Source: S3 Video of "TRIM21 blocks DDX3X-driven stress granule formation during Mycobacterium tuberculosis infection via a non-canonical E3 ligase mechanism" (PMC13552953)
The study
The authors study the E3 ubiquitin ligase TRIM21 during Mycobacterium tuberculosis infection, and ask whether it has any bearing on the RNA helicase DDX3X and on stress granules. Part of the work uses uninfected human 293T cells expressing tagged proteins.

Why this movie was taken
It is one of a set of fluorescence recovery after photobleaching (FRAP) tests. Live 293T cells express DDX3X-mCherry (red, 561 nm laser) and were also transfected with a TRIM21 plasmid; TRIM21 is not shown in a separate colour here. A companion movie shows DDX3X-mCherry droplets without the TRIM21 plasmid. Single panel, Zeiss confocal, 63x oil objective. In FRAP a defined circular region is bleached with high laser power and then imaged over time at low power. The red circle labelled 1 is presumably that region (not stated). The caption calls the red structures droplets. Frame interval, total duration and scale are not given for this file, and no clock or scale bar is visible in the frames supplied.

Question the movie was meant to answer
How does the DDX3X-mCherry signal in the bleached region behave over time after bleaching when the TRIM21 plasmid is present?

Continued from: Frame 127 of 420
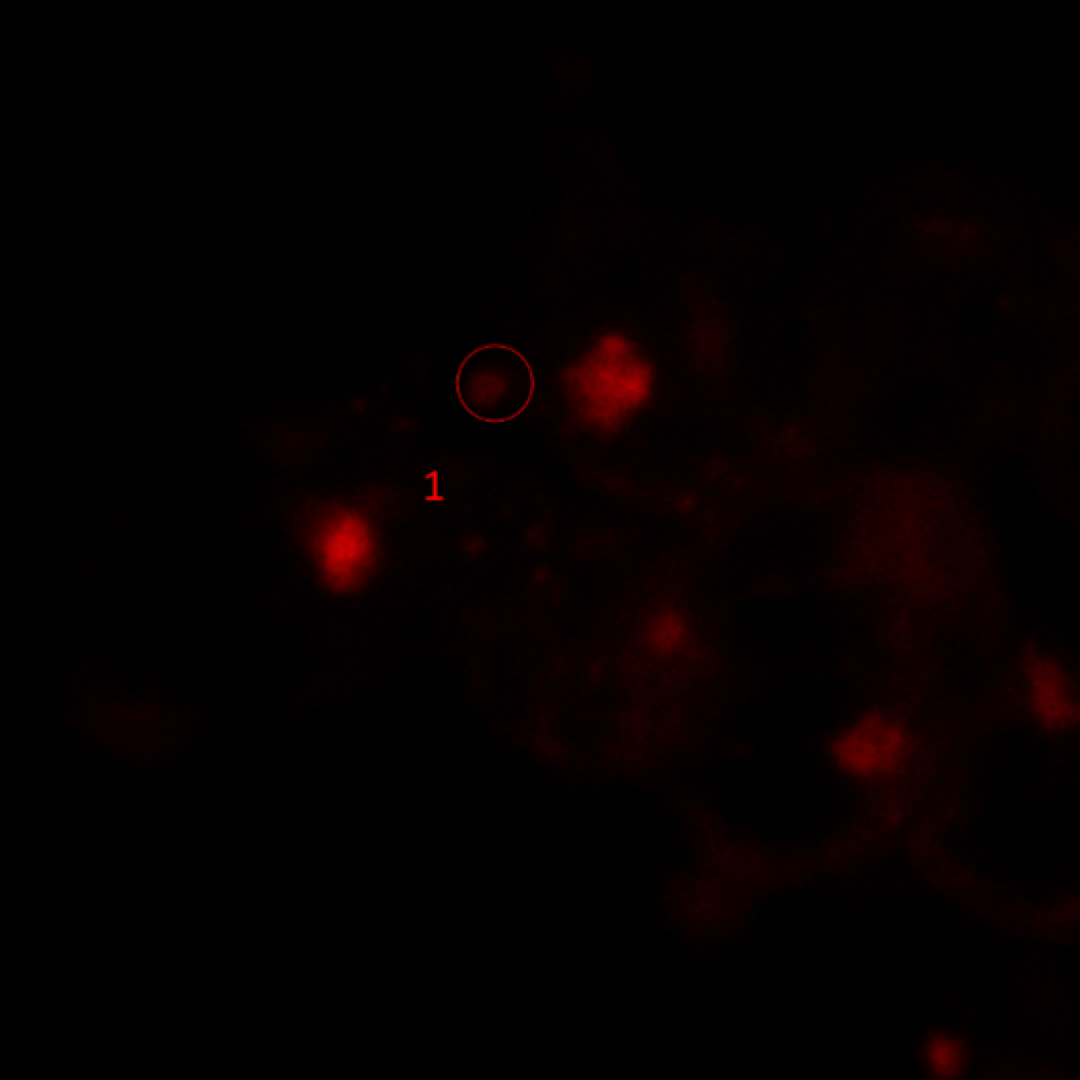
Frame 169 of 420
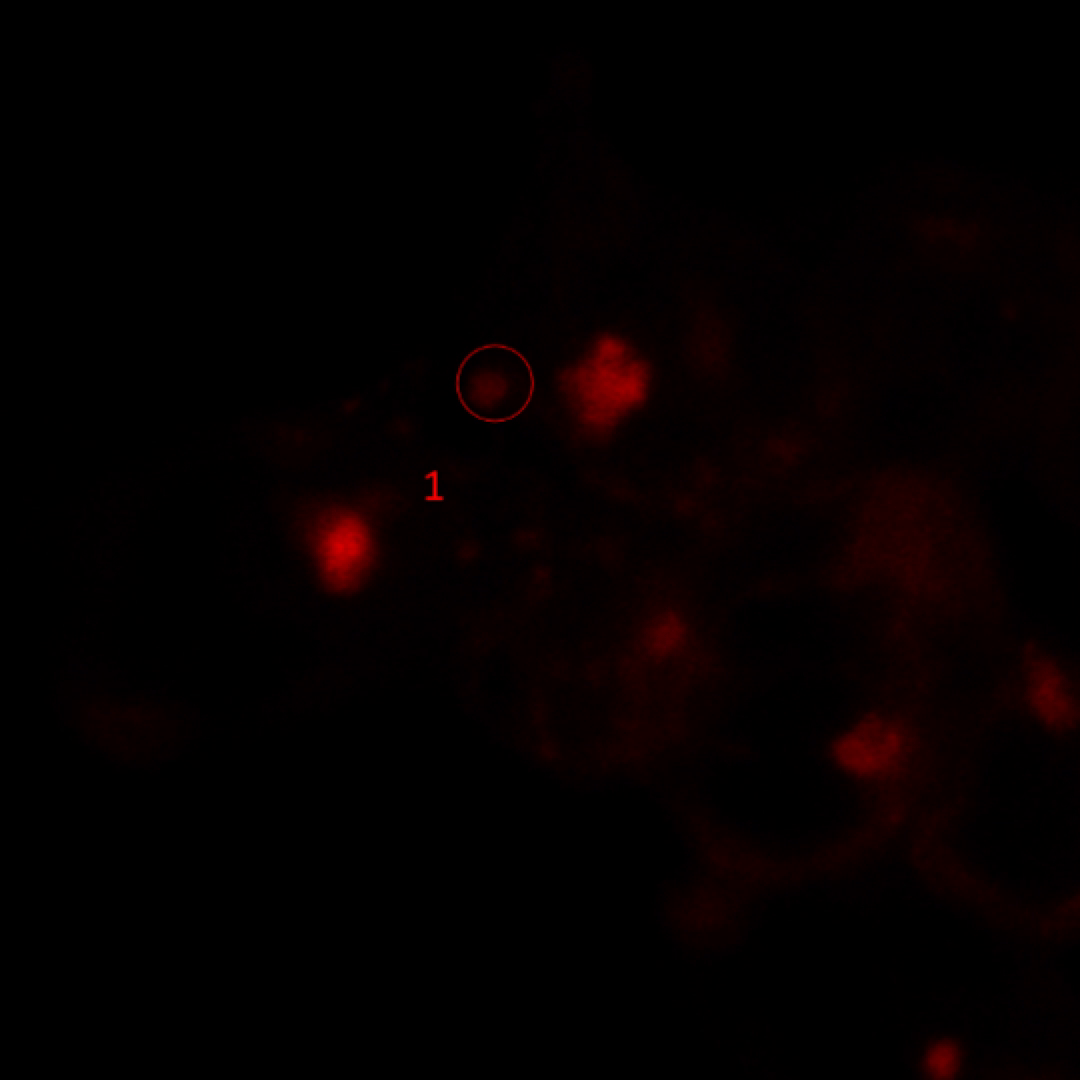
The bleached droplet keeps refilling slowly: about 20% of the lost DDX3X-mCherry signal is back by frame 169, twenty-two images after the first one following the bleach. It is now nearly half as bright again as just after the bleach, though far below its original level, and the unbleached condensates have not brightened. Its centre and rim rise by similar fractions, which hints that entry into the droplet is slower than mixing inside it, though so small a body is hard to resolve. A large pool of rapidly exchanging helicase does not fit, but slow turnover or a scarce bright supply does.

The large lobed condensate edges only slightly closer to the droplet, by about a twentieth of its width, so the earlier creep has nearly stalled. Its lobes have not relaxed; the notches in its edge are, if anything, clearer, though a small focus change could do that. Surface tension would round up a freely flowing liquid body, so this probably reflects viscous or gel-like material, or a cluster of droplets that resist merging. A few small nearby puncta shift by different amounts, consistent with local cytoplasmic jostling, and no fusion among them is visible.

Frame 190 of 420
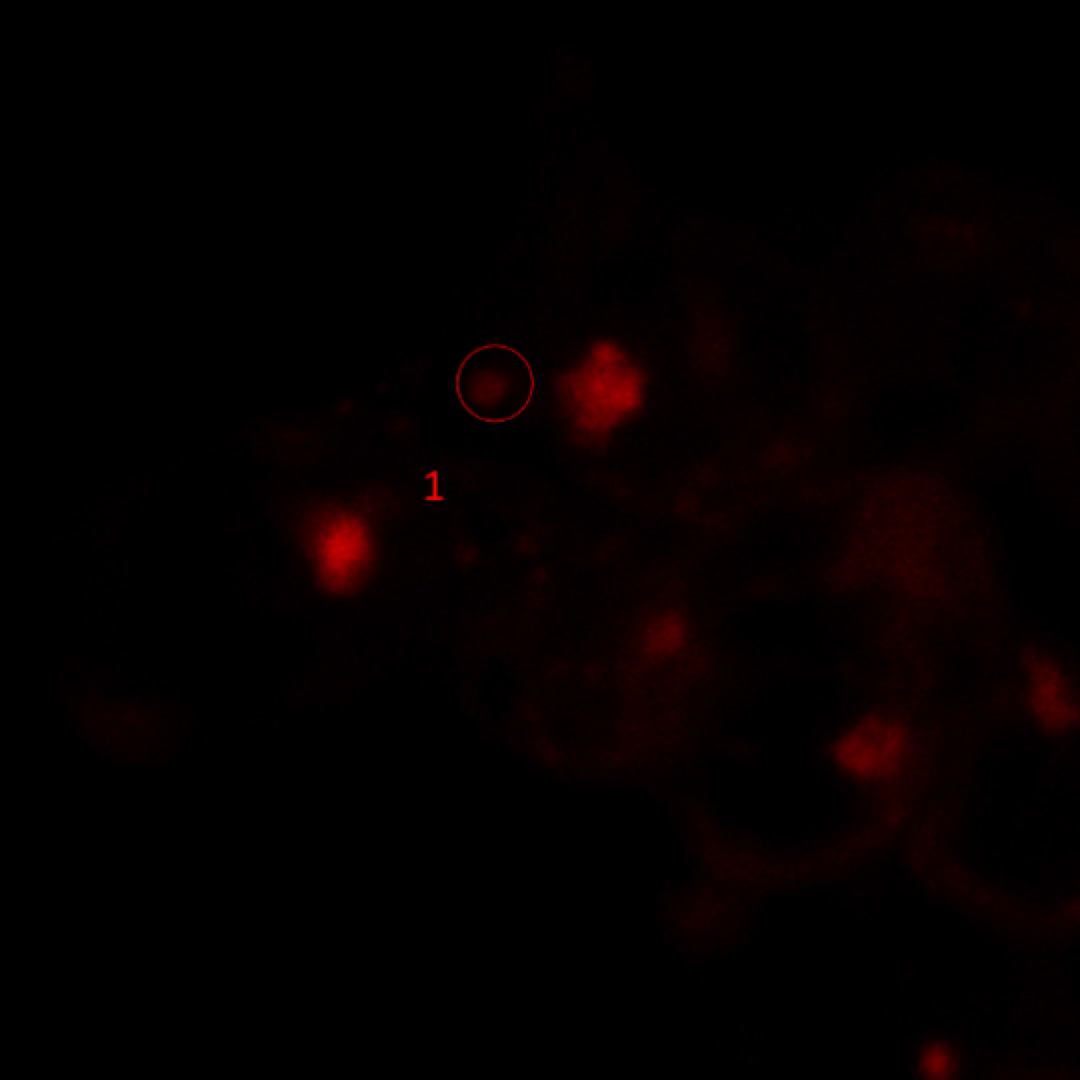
The bleached droplet's slow uptake of DDX3X-mCherry pauses: its signal holds at about 20% of the lost amount from frame 169 to 190, with no gain beyond image-to-image noise. The bright condensate on the droplet's other side keeps its intensity. Most of the helicase remains dark, which weighs further against a large, quickly exchanging pool, without separating tight retention from a scarce bright supply.

The large lobed condensate resumes its slow creep, shifting gradually by somewhat under a tenth of its width, partly toward the droplet and partly past it. The earlier near-stall was therefore a pause. A small, distant condensate moves a similar amount in a similar direction, but the droplet and several other condensates hold still, so local movements of cytoplasm or cells are likelier than stage drift. The large body keeps its lobes as it travels, which still fits a viscous, gel-like or clustered assembly. Any role of TRIM21 remains unresolved.

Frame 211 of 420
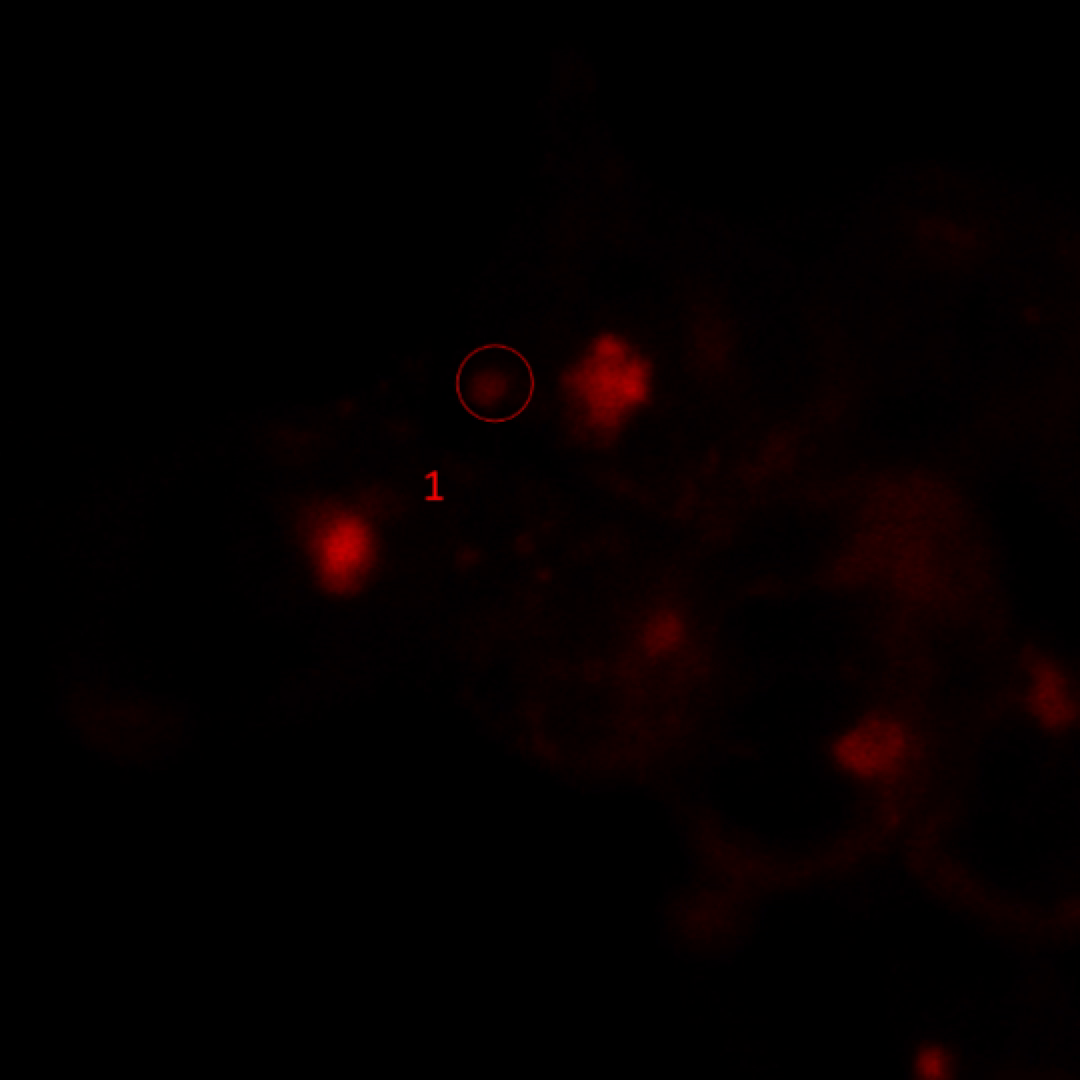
The bleached droplet holds the roughly 20% of DDX3X-mCherry it had regained, adding nothing measurable between frames 190 and 211. It keeps its place and rounded outline, and the bright condensate on its other side holds its intensity and barely moves, so the pause is probably not caused by fading or focus. Whatever exchanges readily with the cytoplasm here is a minority of the helicase, or is waiting on a thin supply.

The large lobed condensate now drifts gradually away from the droplet, by roughly a tenth of its width, while a small distant condensate shifts in roughly the opposite direction. Those opposing paths strengthen the case for separate local movements of cytoplasm or cells over stage drift. The large body keeps its protruding lobes as it moves, which still fits a viscous, gel-like or clustered assembly. It shows no sign of fusing with the droplet, and TRIM21's contribution remains unresolved.

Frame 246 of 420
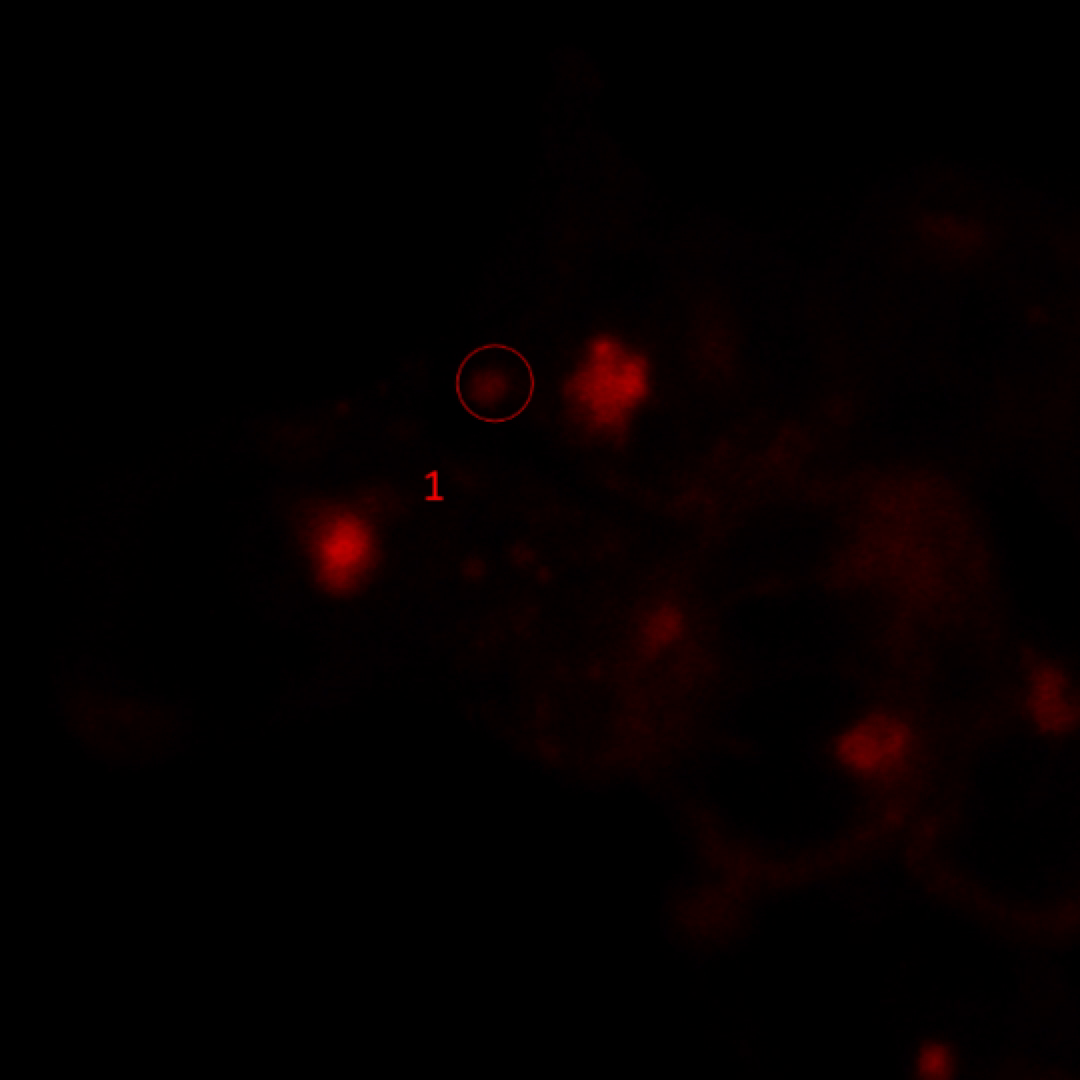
The bleached droplet shows little further gain between frames 211 and 246, sitting at about 20% of the lost DDX3X-mCherry signal. The bright unbleached condensates on either side hold their intensity. The early rise has therefore slowed a good deal, as expected if a small, more mobile fraction exchanged first, though a scarce bright supply would also slow it.

The large lobed condensate has nearly stopped drifting, and its lobes and notches persist rather than smoothing out, which still fits viscous, gel-like or clustered material. Of three small puncta in the cytoplasm below the droplet, two shift by most of their own width while the third hardly moves. They are probably being jostled locally, perhaps with different attachments to their surroundings. None visibly fuses or reaches the droplet, and TRIM21's contribution remains unresolved.

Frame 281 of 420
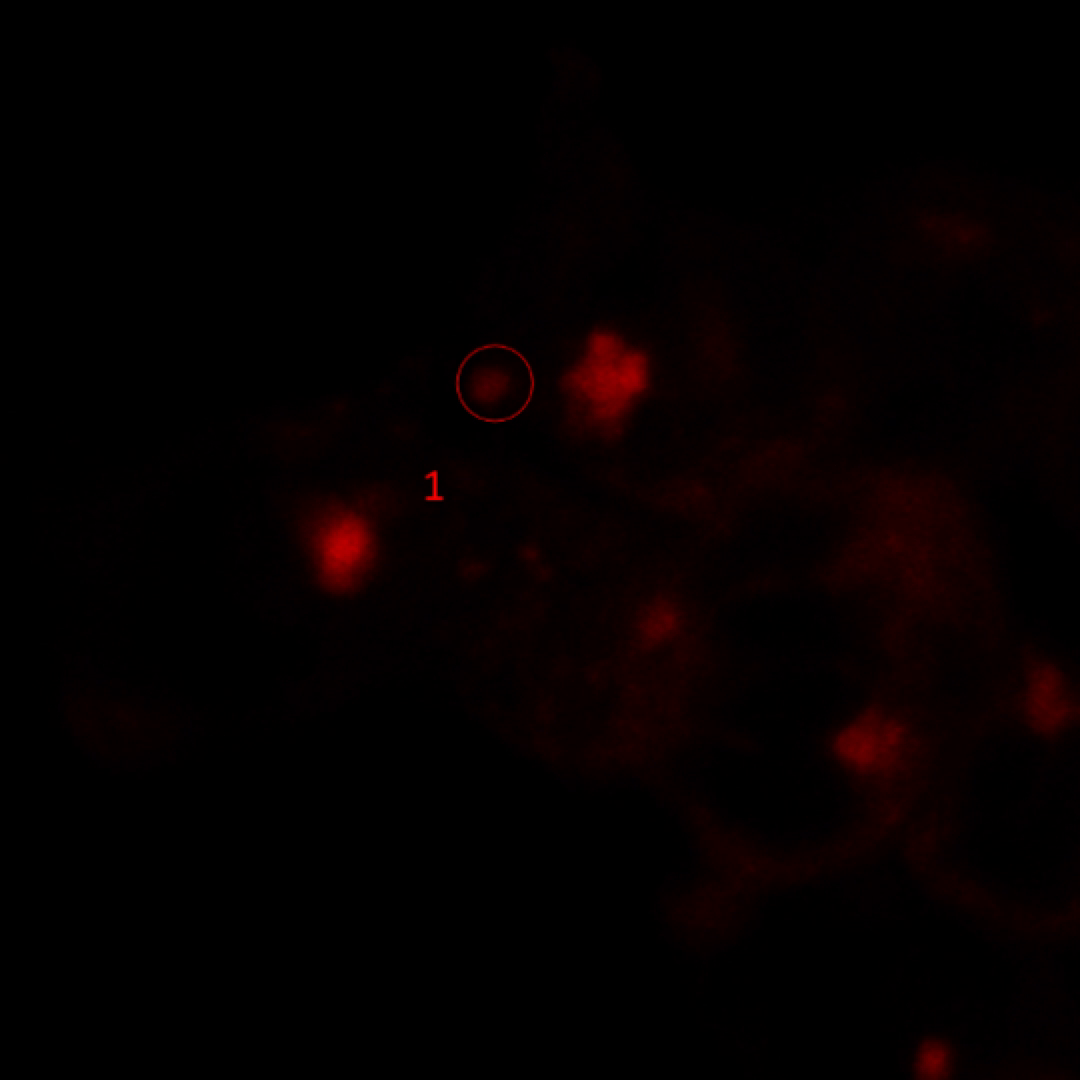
The bleached droplet begins to edge upward again and has regained about 22% of its lost DDX3X-mCherry by frame 281. The bright condensate on its other side keeps its position and has if anything dimmed very slightly, so the gain belongs to the droplet. Most of the helicase remains dark, whether it is tightly held or short of bright replacements.

The large lobed condensate shifts slightly past the droplet, by about a twentieth of its width, and keeps its lobes. This time most of the condensates on its side of the field shift a similar small distance in a similar direction. Because the droplet and its other bright neighbour hold nearly still, this is probably the cells or cytoplasm on that side moving, rather than stage drift. Among the three small puncta below the droplet, one moves closer to its neighbour and they now nearly touch, but they have not clearly fused. TRIM21's contribution remains unresolved.

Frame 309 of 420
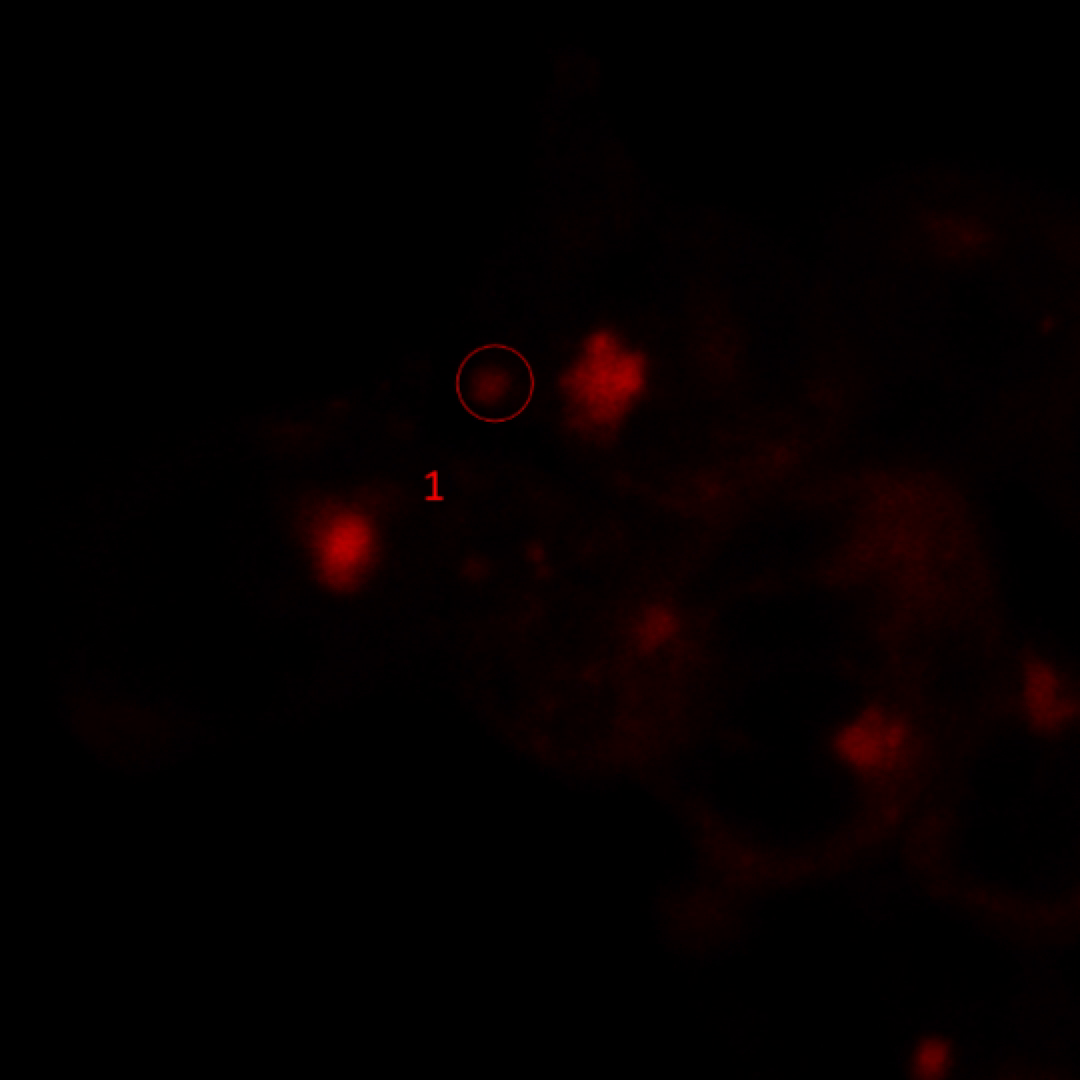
The bleached droplet creeps up by about one more percent of its lost DDX3X-mCherry, to some 23% by frame 309. It keeps its place and rounded outline, and the bright condensates on either side do not brighten. Most of its helicase stays dark, which still fits either tight retention or too few bright replacements.

The two small puncta below the droplet that had nearly touched remain separate. The upper one shifts by less than its own width and now sits almost directly above its partner. Contact is not enough to show whether they could merge, since a small difference in depth may keep them apart. The large lobed condensate moves back toward the droplet by less than a twentieth of its width and keeps its lobes. The faint cytoplasmic DDX3X between it and the probable nucleus redistributes slightly, so the surrounding cytoplasm is probably rearranging while the condensates persist. TRIM21's contribution remains unresolved.

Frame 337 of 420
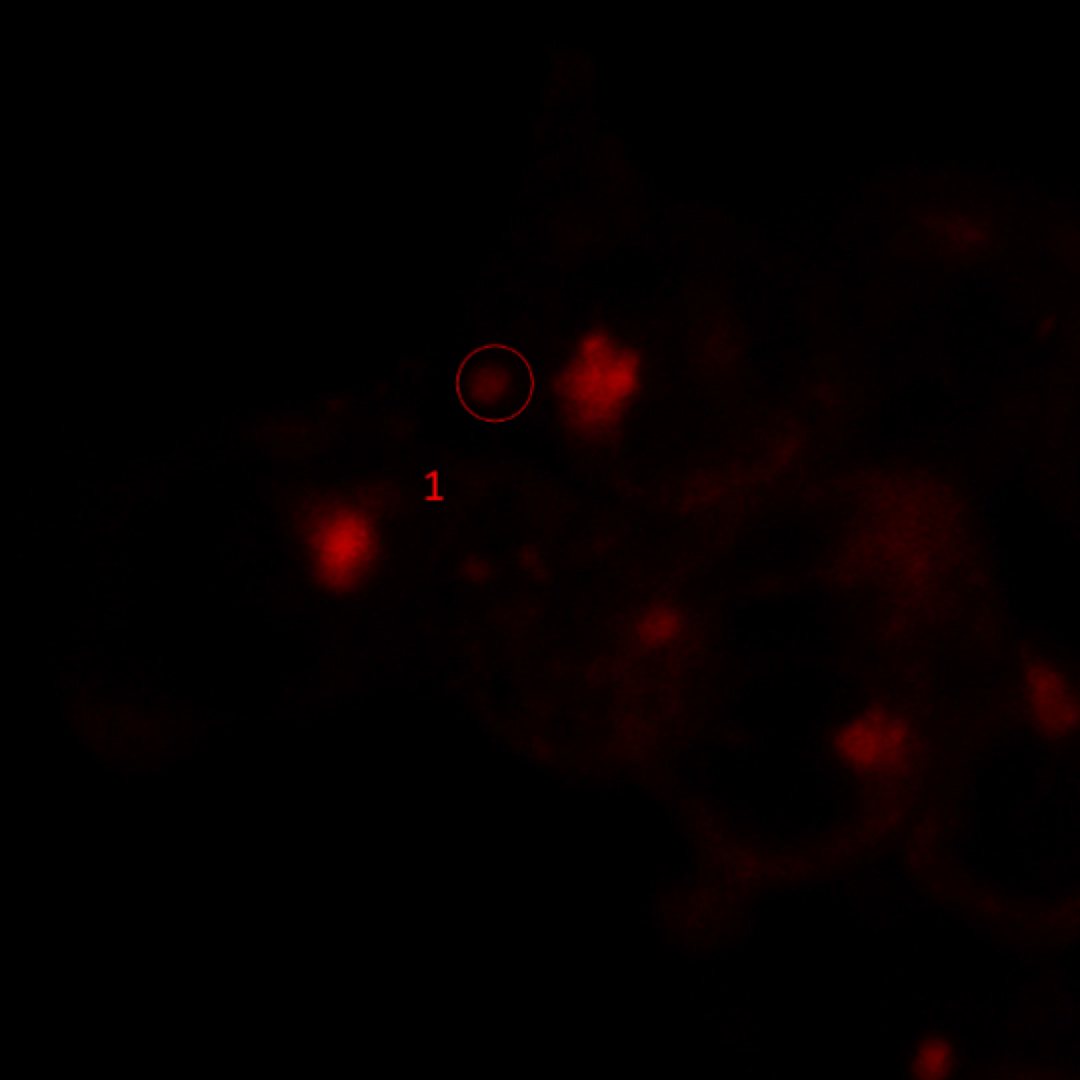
The bleached droplet continues its very slow rise, reaching about 24% of the lost DDX3X-mCherry by frame 337. The unbleached condensates beside it have dimmed by a few percent since the start, so slight fading may hide a little of the recovery but cannot create it. Tight retention and a scarce bright supply both remain possible.

The large lobed condensate stays nearly still at first, then creeps toward the droplet by somewhat under a tenth of its width, mostly after frame 328. Its lobes persist. The condensate at the far edge of the group shifts the opposite way, so separate local movements of cells or cytoplasm are likelier than stage drift. The close pair of small puncta becomes fainter and blurs together by frame 337, but a slight change in depth could do that, so this is not clear fusion. A mid-sized condensate near them looks a little more compact, perhaps from rotation or slow reshaping. TRIM21's contribution remains unresolved.

